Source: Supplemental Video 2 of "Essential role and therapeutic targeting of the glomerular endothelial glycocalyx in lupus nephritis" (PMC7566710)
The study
The authors use intravital multiphoton microscopy of the intact kidney in living, anaesthetised lupus-prone mice to study how activated memory T cells and the sugar-rich coat of the glomerular endothelium relate to kidney disease.

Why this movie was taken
It follows the animal's own T cells in one glomerulus over time, before any hyaluronidase is given. The mouse is NZM.BAFFTg, a young transgenic line with rapid lupus nephritis (the same glomerulus is in Figure 4N). Antibodies were injected intravenously: anti-CD44 (Alexa 488, green) and anti-CD3 (Alexa 594, red). Albumin-Alexa 594 (red) labels the plasma, so red is shared by plasma and anti-CD3. Because labelling is intravenous, it marks cells inside vessels. Proximal tubule cells show non-specific green autofluorescence. Single panel, time-lapse; the legend says 30 minutes. No clock or scale bar is visible in the two frames checked; the frame interval is not clearly stated (150 frames in the file).

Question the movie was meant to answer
What do cells carrying CD3 and CD44 do within the glomerulus over time?

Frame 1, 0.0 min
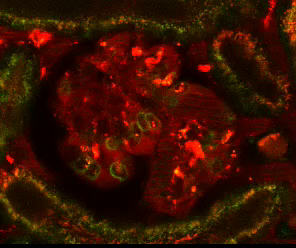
The glomerulus is a knot of capillaries that filters plasma into Bowman's space while its endothelium, coated in a sugar-rich glycocalyx, normally lets most leukocytes pass. CD44, abundant on activated and memory T cells, binds hyaluronan, a component of that coat, so it could tether cells to the wall. The movie asks whether CD44- and CD3-bearing cells pass through, crawl or stay put in this lupus-prone mouse before hyaluronan is digested.

The tuft is perfused: albumin fills its capillary lobes, and fine streaks in the large lobe probably come from unlabelled red cells crossing the scan line. Bowman's space stays dark, so no gross albumin leak is evident at this sensitivity. Leukocytes already occupy the tuft, with several CD44-outlined cells grouped in neighbouring loops, two of them pressed together. Their crisp rims, beside streaked flowing blood, suggest that they are held or slow, but one frame cannot establish arrest.

Some of these cells contain bright spots that could be clustered or internalised anti-CD3. Albumin shares that channel, and other leukocytes carry CD44, so T-cell identity is likely only where both markers follow one cell. The larger bright clumps remain ambiguous. The surrounding tubules' granular signal is largely autofluorescence, not T cells.

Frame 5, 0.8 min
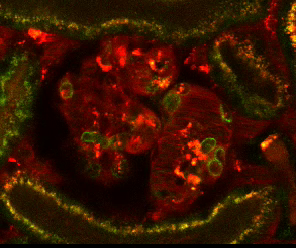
Several CD44-bearing leukocytes are being held in the tuft while blood keeps moving past them. In the large lobe, a round cell beside the cleft between lobes and a thin, flattened one along the outer wall keep their places from about 0.2 to 0.8 min, next to streaked plasma. Freely carried cells would cross a capillary in about a second or less, so this supports the earlier suspicion of slow or arrested cells, though half a minute cannot separate firm adhesion from slow crawling.

The apparent arrivals are probably not recruitment: most of these cells were already faint at the start, and the tubules and capillary outlines change together, so the focal plane has shifted. The same shift could explain the loss of the touching pair.

One cell beside the central clumps goes from a bright-capped, tapered profile to an oval, which could be crawling or a different slice through it. CD44 is clear on these rims, but anti-CD3 is not, so not all can be called T cells.

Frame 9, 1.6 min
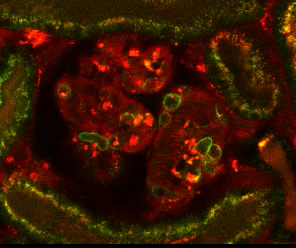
The tuft goes on holding its CD44-bearing leukocytes while plasma streams past. The round cell at the cleft, the flattened cell on the outer wall and the cell at the far edge of the other lobe have now kept their places for over a minute. An elongated cell, probably squeezed along a narrow loop, stays put too. The lower-loop cells vanish and return at the same spots, so they are probably retained while the focal plane shifts; their present absence is not departure.

Traffic continues beside them. At 1.0 min a large, bright CD44-negative body lay against the cleft cell and was gone by 1.2 min, probably carried through by flow. CD44-bearing cells pass as well: small CD44 rims appear beside the flattened cell at 1.2 min, a CD44-rimmed profile lies about one cell diameter further on, against the large-lobe cluster, at 1.4 min, and both sites are clear at 1.6 min. One or two cells probably rolled by, so carrying CD44 does not by itself decide which cells stay, and whether its binding to hyaluronan holds any of them is untested here.

The cleft cell now carries persistent red-channel puncta along its CD44 rim, making it a better T-cell candidate than before, though albumin uptake remains possible.

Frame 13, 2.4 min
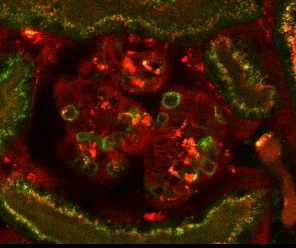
Retention in the tuft now looks reversible. The CD44-rimmed cell at the far edge of the smaller lobe holds its place through 2.2 min, then is gone at 2.4 min, when a similar cell lies about one and a half cell diameters further along the same outer wall. Both carry a bright internal spot, so this is probably one cell that let go, was carried briefly by flow and caught again. If the frame timing is right, that shift in about 12 s is fast for T-cell crawling, which averages about 9 µm per minute in mouse glomerular capillaries (PMC5821889). Departure plus a new arrival is also possible. Focus alone does not explain it, because at 2.0 min, in much the same plane, the cell was still at its old site.

The cleft cell and flattened wall cell remain, and the lower-loop cells return at their old sites as the plane alternates, supporting retention. In the large lobe, a second touching pair fades at 2.0 and 2.4 min but is sharp at 2.2 min, so its losses are not detachment. A CD44-poor clump enlarges in the upper loop by 1.8 min and persists, but its identity is uncertain.

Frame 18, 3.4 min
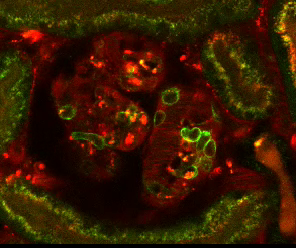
The tuft now appears to recruit new CD44-bright leukocytes. Beside the touching pair in the large lobe, a ragged CD44-rich body appears at 2.8 min, persists, and by 3.4 min has become two joined, sharply rimmed profiles. The site was empty at 2.4 and 2.6 min in planes matching those where it is later occupied, so focus alone cannot explain it. Probably two cells, or one strongly constricted cell, came in with the blood, lodged against cells already held there, then settled or squeezed into the narrow lumen. Adhesion to the wall, to neighbouring leukocytes, or simple mechanical trapping could each hold them. Plasma still streaks through the same lobe, so the obstruction is at most local.

A second capture is likely in the upper loop: a CD44-bearing streak lies at its entrance at 2.8 min, and from 3.0 min a CD44-rich crescent overlies the clump that was CD44-poor before.

The relocated cell at the outer wall has now stayed at its new site for a minute, consistent with release and re-arrest. The cleft cell, flattened cell and elongated cell also remain. The new rims lack clear anti-CD3, so their T-cell identity is unproven.

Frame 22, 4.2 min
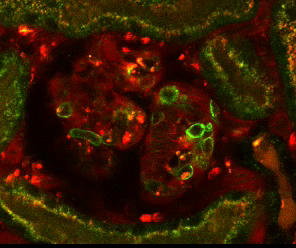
The newly arrived CD44-bright body is changing shape while it stays lodged. Its two lobes give way at 3.8 to 4.0 min to one smooth oval, joined by a narrow neck to a small round profile toward the outer wall. This favours the earlier alternative of a single constricted cell that has relaxed, although one of two cells may have left. The neck could be a trailing tail, a tether or contact with a neighbour. The oval lies only slightly nearer the wall, so squeezing or slow crawling fits better than release into flow. The touching pair is also altered: its inner member is no longer a distinct profile by 4.0 min, while the outer one remains.

The cleft, flattened, elongated and relocated cells all stay.

Bright CD44-poor bodies along the upper tuft margin and at the opposite capsule edge persist. They are not arrivals in this interval: the capsule-edge body was visible on and off from about 1.2 min and the upper ones from 2.8 min, whenever the plane allowed. Their compartment and CD3 identity remain unclear.

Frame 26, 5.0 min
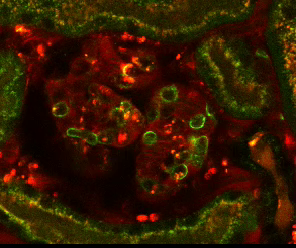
The lodged CD44-bright leukocyte now creeps along its capillary. After allowing for tissue drift, it moves just over half a cell diameter toward the outer wall and rounds up, while its neck and small outer profile disappear. That displacement over about 0.8 min fits crawling or slow squeezing, not release into flow. Because it moved toward the small profile, that profile was probably a leading protrusion or a neighbour, which weakens the earlier trailing-tail idea.

A second CD44-rimmed cell probably arrives and arrests at the inner wall, just downstream or upstream of the faint oval there. It is absent at 4.2 and 4.4 min, faint at 4.8, and sharply outlined at 5.0, when the lower-loop cells have left the plane again. Shifting focus may have sharpened it.

Nearby, two abutting rims at 4.8 min show that the granular outer-wall patch is a leukocyte cut near its surface, so the pair's earlier loss may not have been detachment. Most other cells stay, including the cleft and relocated cells. Neither mobile cell shows clear anti-CD3.

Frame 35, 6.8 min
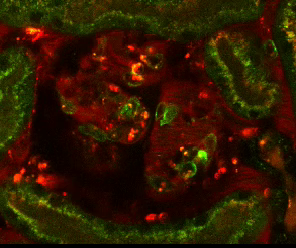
The large lobe is now turning over its CD44-bearing leukocytes, with some crawling and others leaving. The inner-wall cell that arrived near 5.0 min creeps along the wall to the faint oval, moulds against it as a bean by 6.0 min, sprawls into a ragged body at 6.4 min and is compact again at 6.8 min with a pointed end. Its advance of about one and a half diameters in roughly 1.6 min past a stationary neighbour, with these shape changes, favours active crawling over passive arrest, though flow may help pull it out of shape.

An intensely CD44-labelled body at the outer wall, compact from 5.2 min, also edges steadily about one diameter along its loop. It could be a rounded cell or clustered membrane.

The round cell near the cleft leaves its wall and moves more than one diameter across toward the outer wall by 5.6 min, then disappears; the earlier lodged cell is gone too. Both remain absent at 6.4 min in a plane resembling 5.0 min, and plasma streaks through the lobe, so release is likely. Anti-CD3 remains unclear on the mobile cells.

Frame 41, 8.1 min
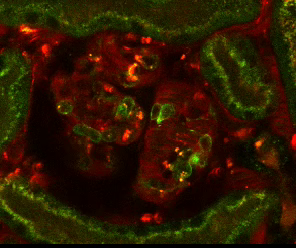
The tuft has moved into a holding phase: its leukocytes stay while plasma still streaks past. The crawler by the inner-wall oval has stopped advancing and settled against it. It shows a hollow, rounded profile with CD44 concentrated at a tapered pole, still present when the plane comes back close to that at 6.8 min. This pole is probably a uropod, the rear projection where CD44 gathers in other polarised T cells. The stable pair suggests arrest without full loss of polarity, though contact with the neighbour could also concentrate the signal.

In the smaller lobe, the "elongated cell" now looks like at least two leukocytes queued end to end, because a bright CD44 border crosses the chain from 7.4 min, as it did when the plane was similar at 2.4 and 5.4 min. I had treated it as one squeezed cell. The relocated cell remains at the far edge.

Near the outer wall, the intense CD44 body dims to rims and then returns with focus, favouring a cell's cap over debris. Granular clumps that appear and fade with the plane are not recruitment. CD3 identity remains unproven.

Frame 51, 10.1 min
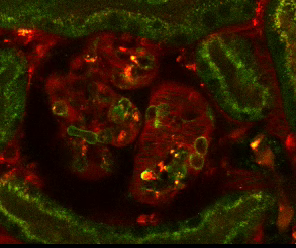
The large lobe captures another leukocyte-sized body while retaining most of the cells already lodged there. At the inner wall near its lower end, a bright red-channel body appears at 9.1 min and stays through 10.1 min, gaining a CD44 crescent. The site was empty at 8.1 min in a similar plane, so arrest from blood is likely. Its two signals remain together, making it a T-cell candidate, but a phagocyte loaded with albumin or antibody would look similar.

Outside the capsule, a brightly CD44-rimmed cell shows in a plasma-filled peritubular vessel at 9.3 min only, absent 12 s before and after, so CD44-bearing cells also pass without lasting arrest.

The crawler's bright pole stays at the contact between the inner-wall pair until it weakens at 10.1 min. From 9.5 min one partner turns hazy while the other keeps its rim, so the hazy cell has probably shifted in depth. At the outer wall, the intense CD44 body fades and two abutting cells sharpen; a faint second rim was already present, so this is not clear recruitment.

In the smaller lobe, the chain now resolves into one waisted, probably squeezed cell against a fainter neighbour, partly restoring my original single-cell reading.

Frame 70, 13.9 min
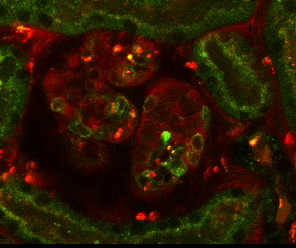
The large lobe loses a CD44-bearing leukocyte, leaving a CD44-rich body where its tail had ended. The mobile partner of the inner-wall pair regains a rounded body by 10.7 min, joined by a thin stalk to an intense CD44 tip. By 12.3 min that tip has moved about one cell diameter toward the central clumps while the body barely shifts, so the tail is probably being drawn out by flow or by adhesion to the clumps. At 12.7 min the body is a fan on a short stub, separated from the tip, and at 12.9 min it is gone, though its wall neighbour remains in focus. Loss within about 12 s suggests release into blood rather than crawling away; exit in depth is also possible.

The fan, broad opposite its stub, supports the uropod reading and suggests the cell was polarised. Recoil after the stalk broke, or the stalk leaving the plane, is also possible. The stranded CD44-rich body hardly changes in size or place as the cell leaves. It could be shed membrane, perhaps concentrated by antibody cross-linking, or a small separate cell on which the stalk was anchored.

The outer-wall pair stays. Anti-CD3 remains unclear on the departing cell.

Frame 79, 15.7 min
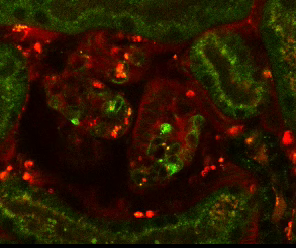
The tuft keeps remodelling its held leukocytes, with one shortening, one probably leaving and one collapsing to a CD44-rich remnant. On the large lobe's outer wall, the long-flattened cell rounds up by 14.9 min, edges about half a diameter toward the neighbouring pair, and touches it by 15.7 min. At 15.3 min CD44 caps its pole away from the pair, as expected for a uropod, so it is probably crawling rather than merely recoiling.

On the cleft-facing wall, a rim sharp at 14.1 min is only faint streaks at 15.3 min in a similar plane, so release is likely. In the smaller lobe, the waisted cell shrinks over the same interval to a compact, intense CD44 spot. It may have contracted, or left its rear membrane behind as proposed for the crawler.

The crawler's supposed stranded tail persists, but has widened and become mottled with darker interior spots. This weakens my shed-membrane reading and leaves a small cell possible. Anti-CD3 remains inconclusive.

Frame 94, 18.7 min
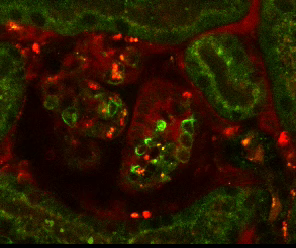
Along the large lobe's outer wall, leukocytes now form a file of three, held end to end without much advance. The cell that rounded up to join the pair concentrates CD44 at the pole facing away from its neighbours, as a strong crescent by 17.3 min, and by 18.7 min a thin spike trails from it along the wall. This supports a uropod, with the spike probably an adhesive retraction fibre.

Plasma is increasingly shut out beside them. Its signal in the lobe's lower half, about 0.75 of that in the upper part at 15 to 16 min, is about 0.55 from 16.5 min, where dark and CD44-rimmed bodies pack the loops; drifting focus may contribute. In the upper part, unlabelled blood cells show as whole ovals instead of streaks at 17.1 to 17.3 min, so flow probably slowed briefly, and streaks return by 18.3 min.

In the smaller lobe, the compact CD44 spot opens into a crescent, then a complete round rim: I was wrong to call it a remnant, as the cell was probably intact. The supposed stranded tail now looks hollow and rimmed, favouring a small cell.

A streaked body at the upper outer wall at 17.7 min leaves a faint profile at its site through 18.7 min, so it is probably a held cell shifting in focus. At the lower inner wall, the CD44 profile with red-channel puncta lies where the body caught near 9.1 min was still seen at 16.3 min, so it is a resident; the ring beside it, absent at 18.5 min, may be an arrival.

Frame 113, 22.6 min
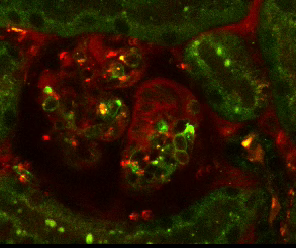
The tuft's held leukocytes are now gathering CD44 into compact caps. In the outer-wall file, the third cell's crescent becomes a broad band at 19.3 min, a branched web at 19.9 and, from 20.5, a dense cap against the wall beside a dark, CD44-poor body. The two cells behind it stay. One cell has probably pulled its CD44-rich membrane into a uropod and turned within the lumen, although the dark body could be a separate cell. In the smaller lobe, a cell rimmed nearly all round also gains a bright pole by 19.9 min and keeps it. Migratory polarisation could do this, but anti-CD44 cross-linking could cause capping as well.

A red-channel clump lies beside the relocated cell by 19.5 min and shows a CD44 cap from 20.5 min, so it may be a new arrest. The crescent-rimmed cell at the upper outer wall sits where a faint profile was already present, so it is more likely refocused. Outside the capsule, a CD44-bearing cell lodges from 21.3 min, probably in a peritubular capillary, so retention may extend beyond the tuft. The red-channel body against it was there before the cell came, so it is not evidence of CD3.

Tubule cells near the glomerulus are meanwhile enlarging bright round bodies at fixed sites, probably endosomes or lysosomes rather than leukocytes.

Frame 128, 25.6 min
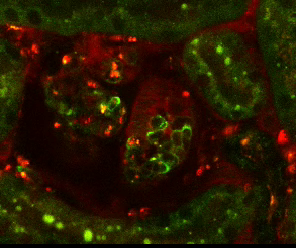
A leukocyte now seems to crawl along the large lobe's inner wall while most of its neighbours hold. A red-channel clump bordered by CD44 advances from 22.6 to about 24.2 min, then slows. It covers about one cell diameter toward the streaked plasma, while nearby cells barely shift. CD44 lies mainly behind the clump at 23.0 to 23.6 min, as expected for a uropod. By 25.6 min the clump has resolved into puncta within a partial CD44 rim. This could be a T cell with clustered anti-CD3, or a phagocyte carrying albumin or antibody.

The supposed stranded tail opens into a ring at 25.0 to 25.6 min, making an intact cell likely and membrane shedding unlikely. The outer-wall cap also thins to an arch, but it covers a small rounded profile against the wall, while the dark body beside it shows a faint rim of its own. The cap and the dark body are therefore probably two cells. A focus shift may contribute to both changes.

The relocated cell's absence at 25.6 min is probably focal: it also faded at 24.6 min and returned. The peritubular cell stays lodged, appearing spindle-shaped at 23.0 min.

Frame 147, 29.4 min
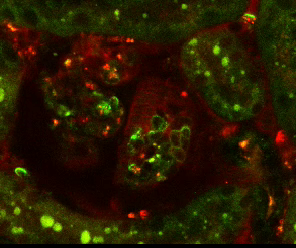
The tuft ends the movie still holding most of its CD44-bearing leukocytes while plasma streaks past in the large lobe's upper part; its packed lower half holds only about half as much plasma signal. The inner-wall crawler edges about half a diameter further by 28.2 min, with CD44 gathered at its rear, supporting a uropod. It then becomes a dense CD44 patch with little visible red-channel signal, so it may have contracted or turned, although the 29.4 min plane differs. At 27.2 min a long, looped CD44-bright profile lies beside it and is gone by 27.4 min, probably a cell passing along the wall.

In the smaller lobe, a compact red-channel clump beside the capped cell breaks into scattered puncta by 26.8 min, within a widening CD44-rich patch. One cell has probably spread against its neighbour. The upper round cell and outer-wall file hold.

Outside the tuft, a cell carrying both signals enters a peritubular capillary from 27.8 min, red-channel material leading and a CD44 band at its rear, and is nearly stationary by 29.4 min. The earlier peritubular cell shows a CD44 rim without red-channel bodies at 29.4 min, so those belong to a neighbour, weakening its T-cell candidacy. In the tubules the round bodies keep growing at fixed sites.

Overall, prolonged retention with slow crawling and occasional release fits best; CD44's role remains untested here.

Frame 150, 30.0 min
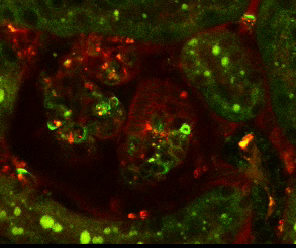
The tuft shows no convincing recruitment or release in these last 36 seconds; its leukocytes are held while plasma keeps streaking past in the large lobe's upper part. The capped pair in the smaller lobe changes from crescent to ring and back as the plane returns, so both cells have stayed.

At 30.0 min an intense CD44 ring on the outer-wall file, red-channel clumps in the large lobe and CD44-rimmed profiles in the lower smaller lobe all appear within 12 seconds. A body outside the capsule brightens too. All lie in one band of scan lines, so breathing probably brought another depth into view mid-scan. Red-channel clumps and CD44-bearing bodies like these came into view at 24.6 and 27.0 min too, so they are probably residents at that depth, and the ring may be the capped cell cut there; arrival cannot be excluded.

The upper peritubular cell stays lodged, which supports arrest. The lower one again has red-channel material against its CD44 rim from 29.6 min, but a red-channel body occupied that spot before the CD44-bearing cell arrived at 21.3 min. The overlap is therefore probably with a neighbour and does not identify a T cell.

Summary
The glomerulus filters plasma through a capillary tuft while leukocytes normally pass or pause along its walls; in resting mouse glomeruli about five CD4 T cells an hour are held, for about 4 min each (PMC5821889). Here, CD44-bearing leukocytes already occupied the tuft at 0 min, and several kept their places for many minutes. Retention was dynamic. CD44-bearing cells also passed through (1.2 to 1.4 min). One cell probably released and re-arrested at 2.4 min. A CD44-bright body lodged at about 2.8 min, then crept roughly half a cell diameter by 5.0 min. Another cell crawled about one and a half diameters along the inner wall from 5.0 to 6.8 min, paused beside a neighbour, and vanished at 12.9 min. Cells on the outer wall formed a file of three by 18.7 min, and CD44 gathered into caps by about 20.5 min. A cell with red-channel material crawled from 22.6 to 28.2 min. CD44-bearing cells also passed (9.3 min) or lodged (from 21.3 min) in probable peritubular capillaries. From 16.5 min the large lobe's lower half, packed with leukocytes, held only about half the plasma signal of its upper part, against parity at the start. Shifting focal planes make net accumulation uncertain.

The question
The movie answers this partly. CD44-bearing leukocytes mostly stay in the glomerulus for minutes, some crawling slowly and a few apparently rolling by, arriving or leaving. Retention shows best in the large lobe's outer-wall cells (8.1 to 18.7 min) and the smaller lobe's far-edge cell (3.4 to 18.7 min). Arrival shows at 2.4 to 3.4 min, and crawling at 5.0 to 6.8 and 22.6 to 28.2 min. What CD3-bearing cells do is less clear: anti-CD3 shares its channel with albumin, which inflammatory cells in this glomerulus take up, and few rims carry persistent red-channel puncta. Without hyaluronidase or CD44 blockade, the movie cannot show that CD44 binding to hyaluronan holds them. In other mice, blocking CD44 did not alter glomerular retention of monocytes or neutrophils (PMC10909409), so tethering cannot be assumed for every CD44-bearing cell.

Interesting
First, CD44 concentrates at one pole of several held cells (8.1, 18.7 min), probably as a uropod, suggesting that arrested cells stay polarised. I am moderately sure of the polarity but less of its cause, since antibody cross-linking can also cap CD44. Monovalent anti-CD44 fragments or a membrane reporter would test this.

Second, held leukocytes abut, as pairs or a file (3.4, 8.1, 18.7 min), and plasma fades from the packed lower half of the large lobe. They could reflect adhesion between leukocytes, a shared sticky wall patch or narrow lumens, and the crowding may obstruct flow. The plasma loss also shows in frames returning to a similar depth, but slow drift could add to it. Fast volumetric imaging with red-cell tracking and integrin or CD44 blockade could separate these.

Third, tubule cells build large round bodies, growing at fixed sites from about 15 min; one enlarges more than twentyfold in area by 29 min. Such steady growth is hard to explain by a deeper plane alone. They could be lysosomes fusing and collecting filtered label, or autofluorescence rising with illumination; they glow in both channels at a steady ratio, which does not separate the two. Unlabelled controls, spectral imaging and a lysosomal marker would test it.

